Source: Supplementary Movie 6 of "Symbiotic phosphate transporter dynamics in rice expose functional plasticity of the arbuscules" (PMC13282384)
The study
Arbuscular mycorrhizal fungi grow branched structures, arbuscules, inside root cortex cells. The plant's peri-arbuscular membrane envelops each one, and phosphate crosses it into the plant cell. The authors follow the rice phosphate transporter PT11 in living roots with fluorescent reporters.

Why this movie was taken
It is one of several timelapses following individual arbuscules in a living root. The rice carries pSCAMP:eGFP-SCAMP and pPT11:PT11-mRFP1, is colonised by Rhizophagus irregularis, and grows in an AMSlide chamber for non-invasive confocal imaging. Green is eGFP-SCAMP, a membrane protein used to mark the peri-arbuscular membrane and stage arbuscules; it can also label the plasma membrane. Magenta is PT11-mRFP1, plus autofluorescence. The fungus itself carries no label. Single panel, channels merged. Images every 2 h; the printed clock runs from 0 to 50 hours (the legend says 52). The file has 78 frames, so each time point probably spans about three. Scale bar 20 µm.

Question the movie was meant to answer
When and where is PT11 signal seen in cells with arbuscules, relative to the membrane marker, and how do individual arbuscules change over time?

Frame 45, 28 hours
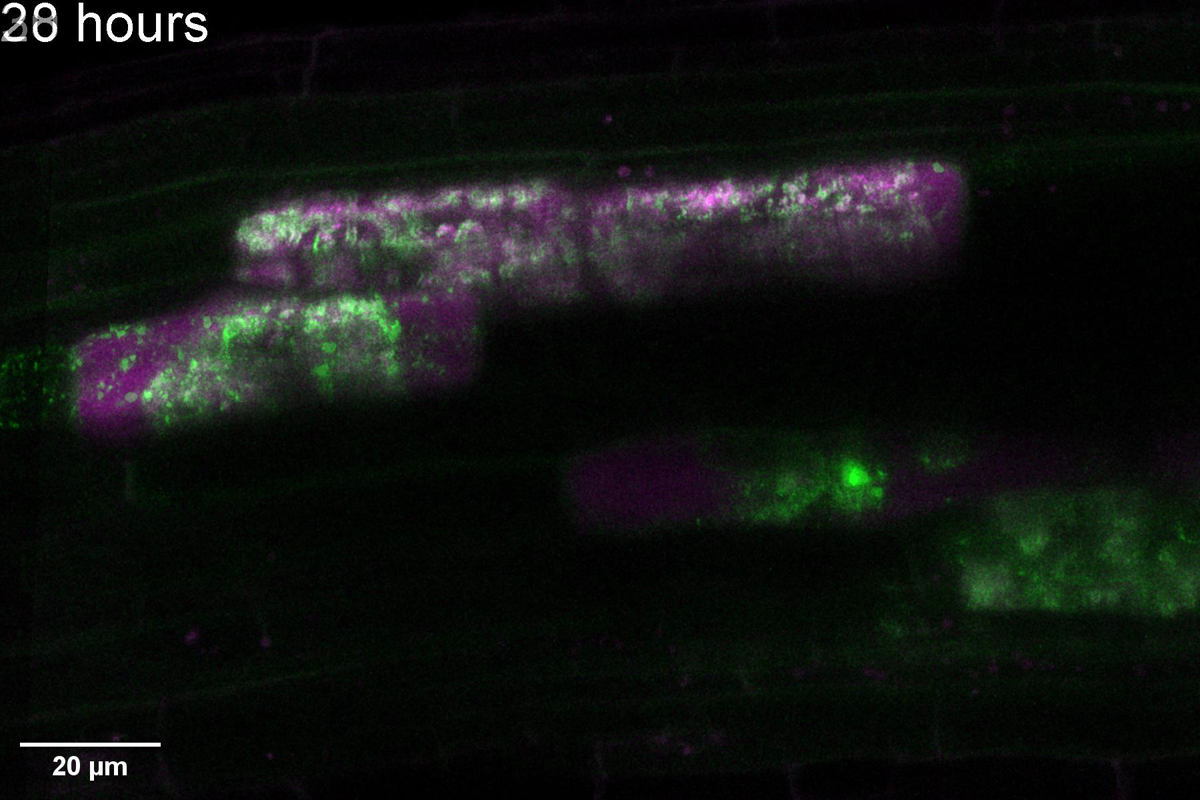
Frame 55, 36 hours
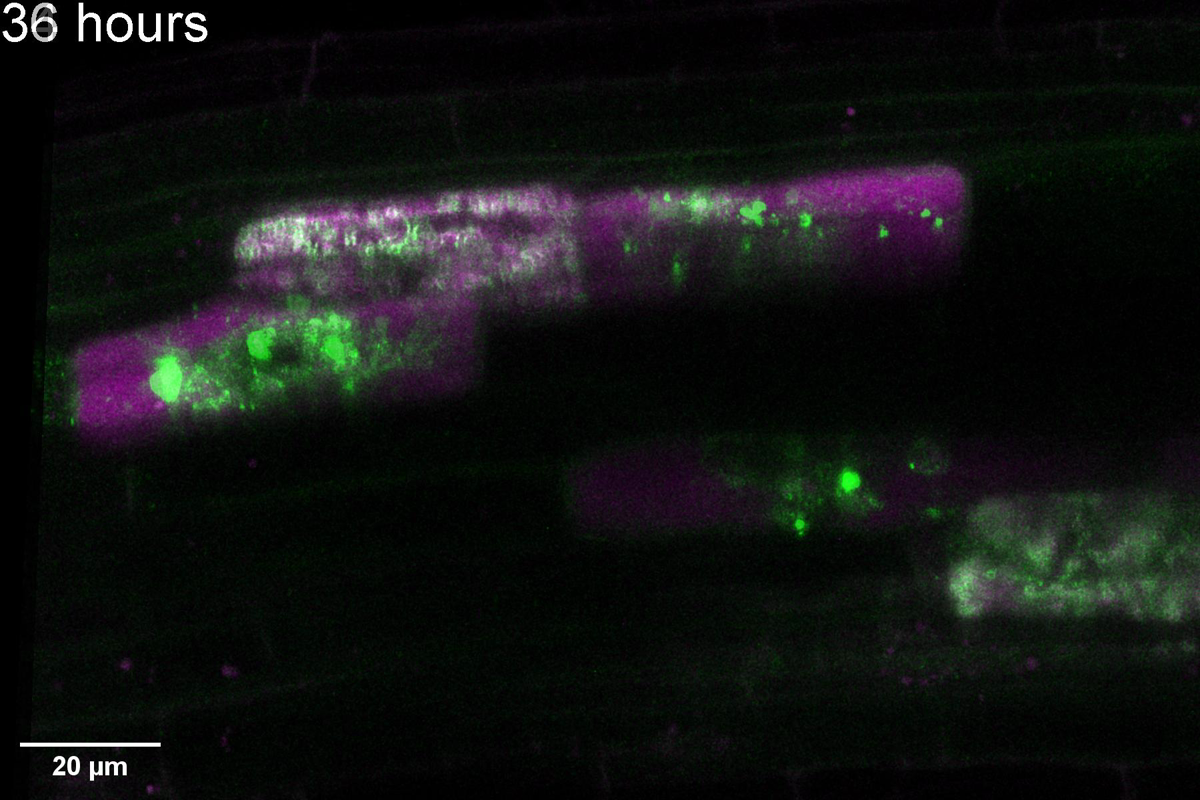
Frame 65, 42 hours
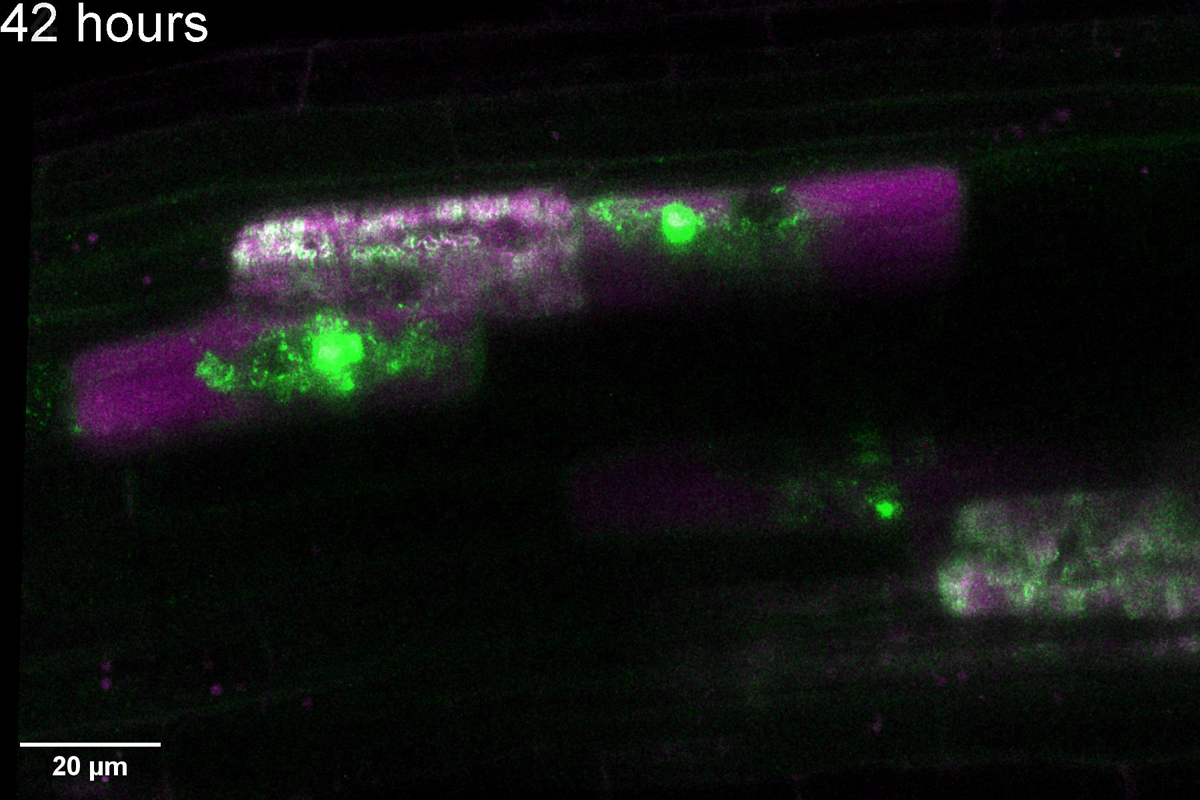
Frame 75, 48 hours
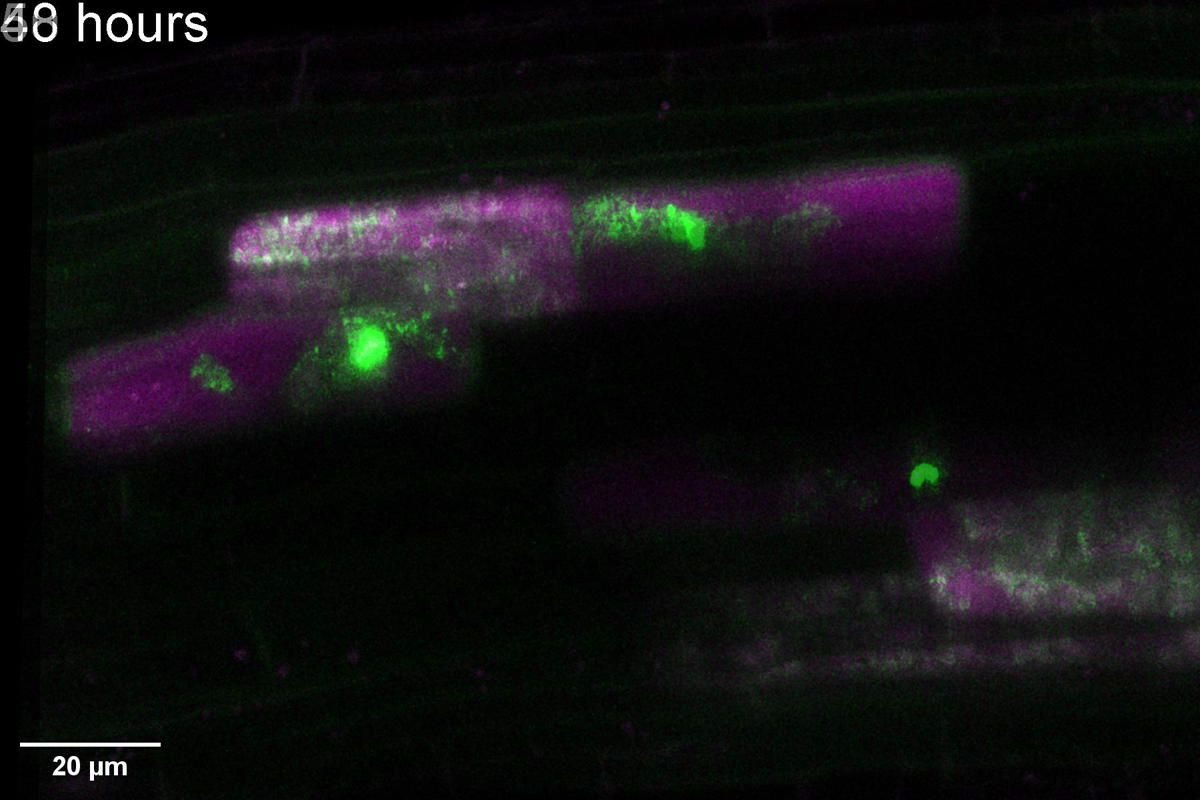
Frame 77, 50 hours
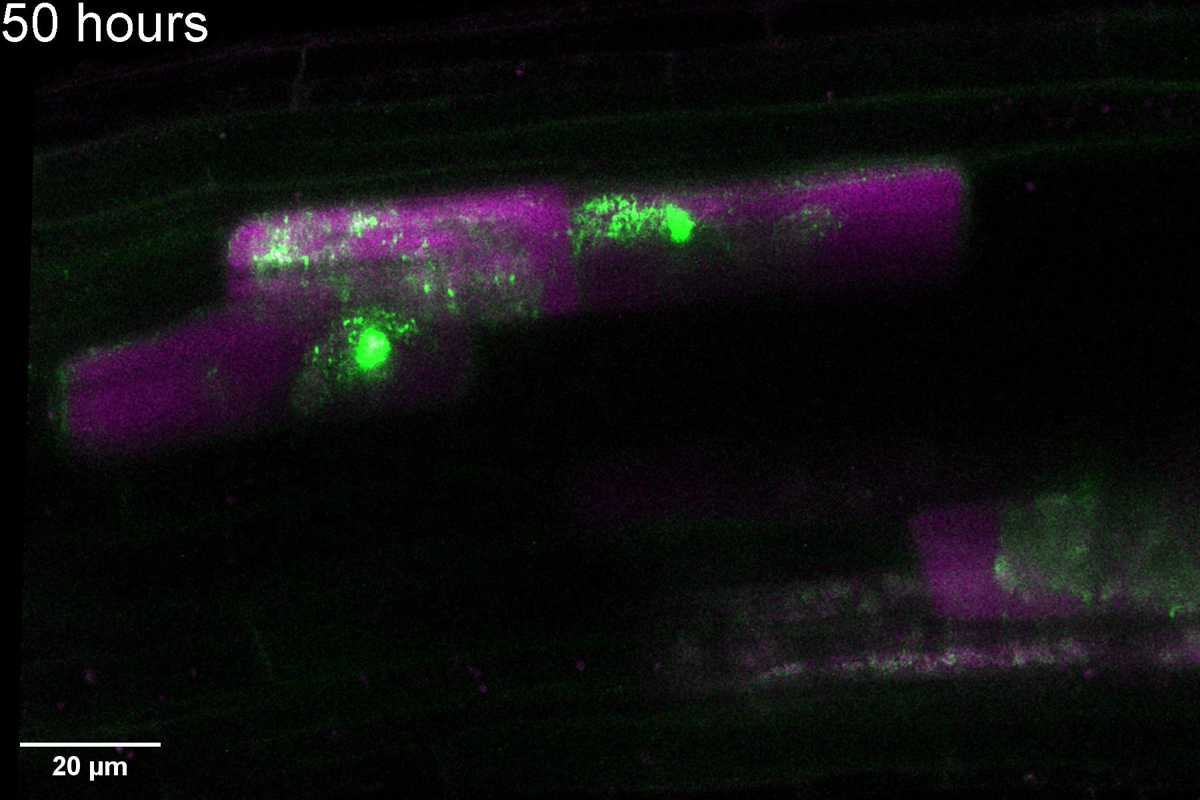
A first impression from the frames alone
The membrane loses distinct PT11 while SCAMP persists in remnants for many hours. Seen: as branches withdraw, PT11 signal becomes diffuse in the cell space, while SCAMP stays on remnants, then granules, then clumps. The order repeats in several cells collapsing at different times. Inference: the host may strip the transporter from the peri-arbuscular membrane, ending phosphate uptake before dismantling the compartment. Alternatively, the two proteins share a fate and only the stability of their tags differs.

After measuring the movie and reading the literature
Phosphate transporter leaves collapsing arbuscules before membrane marker
In all 11 collapsing arbuscules measured, the tagged phosphate transporter lost its sharp branch outline before another membrane protein lost its own fine pattern, and its red tag became diffuse; the authors already report this and attribute the diffuse red to the vacuole.

Does a rice cell remove its phosphate importer before it dismantles an arbuscule? The tests that would decide this, phosphate flux, a vacuole marker and a fluorophore-swap time-lapse, are not available, so cause is untested here. What can be seen is order.

In 11 of 11 collapsing arbuscules across five movies, PT11 lost its fine branch pattern before SCAMP lost its own, using a test that ignores SCAMP when scoring PT11; two arbuscules that had not collapsed did not cross. In the brightest cell PT11 structure fell from 8.9 at 26 h to 4.9 at 30 h, near the 4.1-4.8 of featureless haze, while SCAMP stayed at 13-16. The upper-left neighbour kept sharp PT11 in the same frames until 48 h, which excludes bleaching and focus. Four complete lags are 6 to 26 h; in seven cells SCAMP outlasted the movie.

Several measurements narrow this. In 3 of 11 cells SCAMP structure also dropped sharply in the same interval and recovered only as granules or clumps, so SCAMP on remnants is not proof that the same membrane survives. Total magenta ended below half of its mature level in 5 of 11, so the tag is not generally conserved. SCAMP area shrank before PT11 loss in 5 of 11, together in 3 and after in 3, by a crude measure. 'Uptake ends before dismantling' is therefore not supported as a rule; at 26 h PT11 is still on retreating branches.

The best explanation is promoter shut-off plus vacuolar turnover. The haze fills space the branches leave, and mRFP1, unlike eGFP, tolerates acid and proteases. Tag stability alone fails, because PT11-eGFP and PT11-mClover3 are also gone at late collapse. PT11 promoter recovery falls from 88% of mature to 0% of late-collapse cells, and PT11 driven by the SCAMP promoter leaves aggregates around collapsed arbuscules. Selective removal is not excluded (about 15%).

The source paper states the finding: PT11 removed on collapse and mRFP1 left in the vacuole because of pH tolerance, citing this movie. Its Fig 4 shows the same end state with four fungi, and Figs S6-S9 hold the tag controls, transects and lifetimes. A review describes the same loss for GFP-tagged PT4/PT11. Only the per-cell timing is added here. One weak lead, PT11 declining before visible collapse, is clear in 1 of 11 cells.

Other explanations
A. Active, selective stripping that ends phosphate uptake before dismantling. The decisive tests (phosphate flux, endocytosis block, swap timelapse) cannot be run here. For: PT11 goes before SCAMP in 11 of 11; PT11 falls before SCAMP area shrinks in 3 of 11 (Movie 2 left 22 vs 26 h, Movie 3 12 vs 16, Movie 4 r2 22 vs 24). Against: area shrinks first in 5 of 11 (brightest 26 vs 30; upper-right 32 vs 34; Movie 5 midR 30 vs 40; Movie 2 main 28 vs 30; Movie 4 r3 12 vs 20, noisy) and in the same time point in 3 of 11. The area measure is crude: it also crosses in the non-collapsing Movie 5 arbuscule. PT11 is visible on retreating branches at 26 h. About 15%.
B. Only tag stability differs. Explains seeing magenta haze and no green haze; does not explain membrane loss of PT11-eGFP and PT11-mClover3. About 4% as the whole story.
C. Bleaching, focus or scaling. A neighbour brightens in the same frames. Under 2%.
D. Haze hides membrane PT11 in maximum projections. May contribute; structure equals featureless haze in the brightest cell, but per-movie noise floors were measured only in Movie 6. About 5% as a major cause.
E. Magenta is autofluorescence. Some red spots in clumps, but no haze in the PT11-eGFP autofluorescence panel. Under 3%.
(Not mutually exclusive.)

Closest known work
PMC13282384 (source, opened) is nearest: same cells, observation and vacuole explanation, with fluorophore and promoter controls. Left as new: only the per-cell timing and counts. PMC13655796 (review, opened): reports Pumplin and Kobae finding MtPT4-GFP and OsPT11-GFP undetectable in degenerating arbuscules; same loss with GFP, and no two-marker time course is described in the passages read; primary papers not opened. PMC6032295 (opened): mRFP1 acid and protease tolerance versus EGFP; not about arbuscules. PMC13237562 seen only as a search result.

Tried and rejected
Bleaching and focus loss (neighbour brightens in the same frames). Blended frames (one clean frame per time point used; 77 and 78 identical). Saturation: a near-constant ~800 saturated pixels fits the printed scale bar; clumps saturate in green. First bandpass/mask version gave the same order but mixed haze into the mask. The correlation-weighted timing is biased, because correlation falls when SCAMP relocates, so the PT11-only test replaced it. My earlier wordings 'total magenta largely retained' and 'withdrawal starts first' were too wide: they hold in 6 of 11 (above half of mature level at the end) and 5 of 11 (3 more simultaneous). Movie 5 lowerL's exact hour depends on a bright 10-h time point. No phosphate transport, vacuole marker or swap time-lapse could be tested.

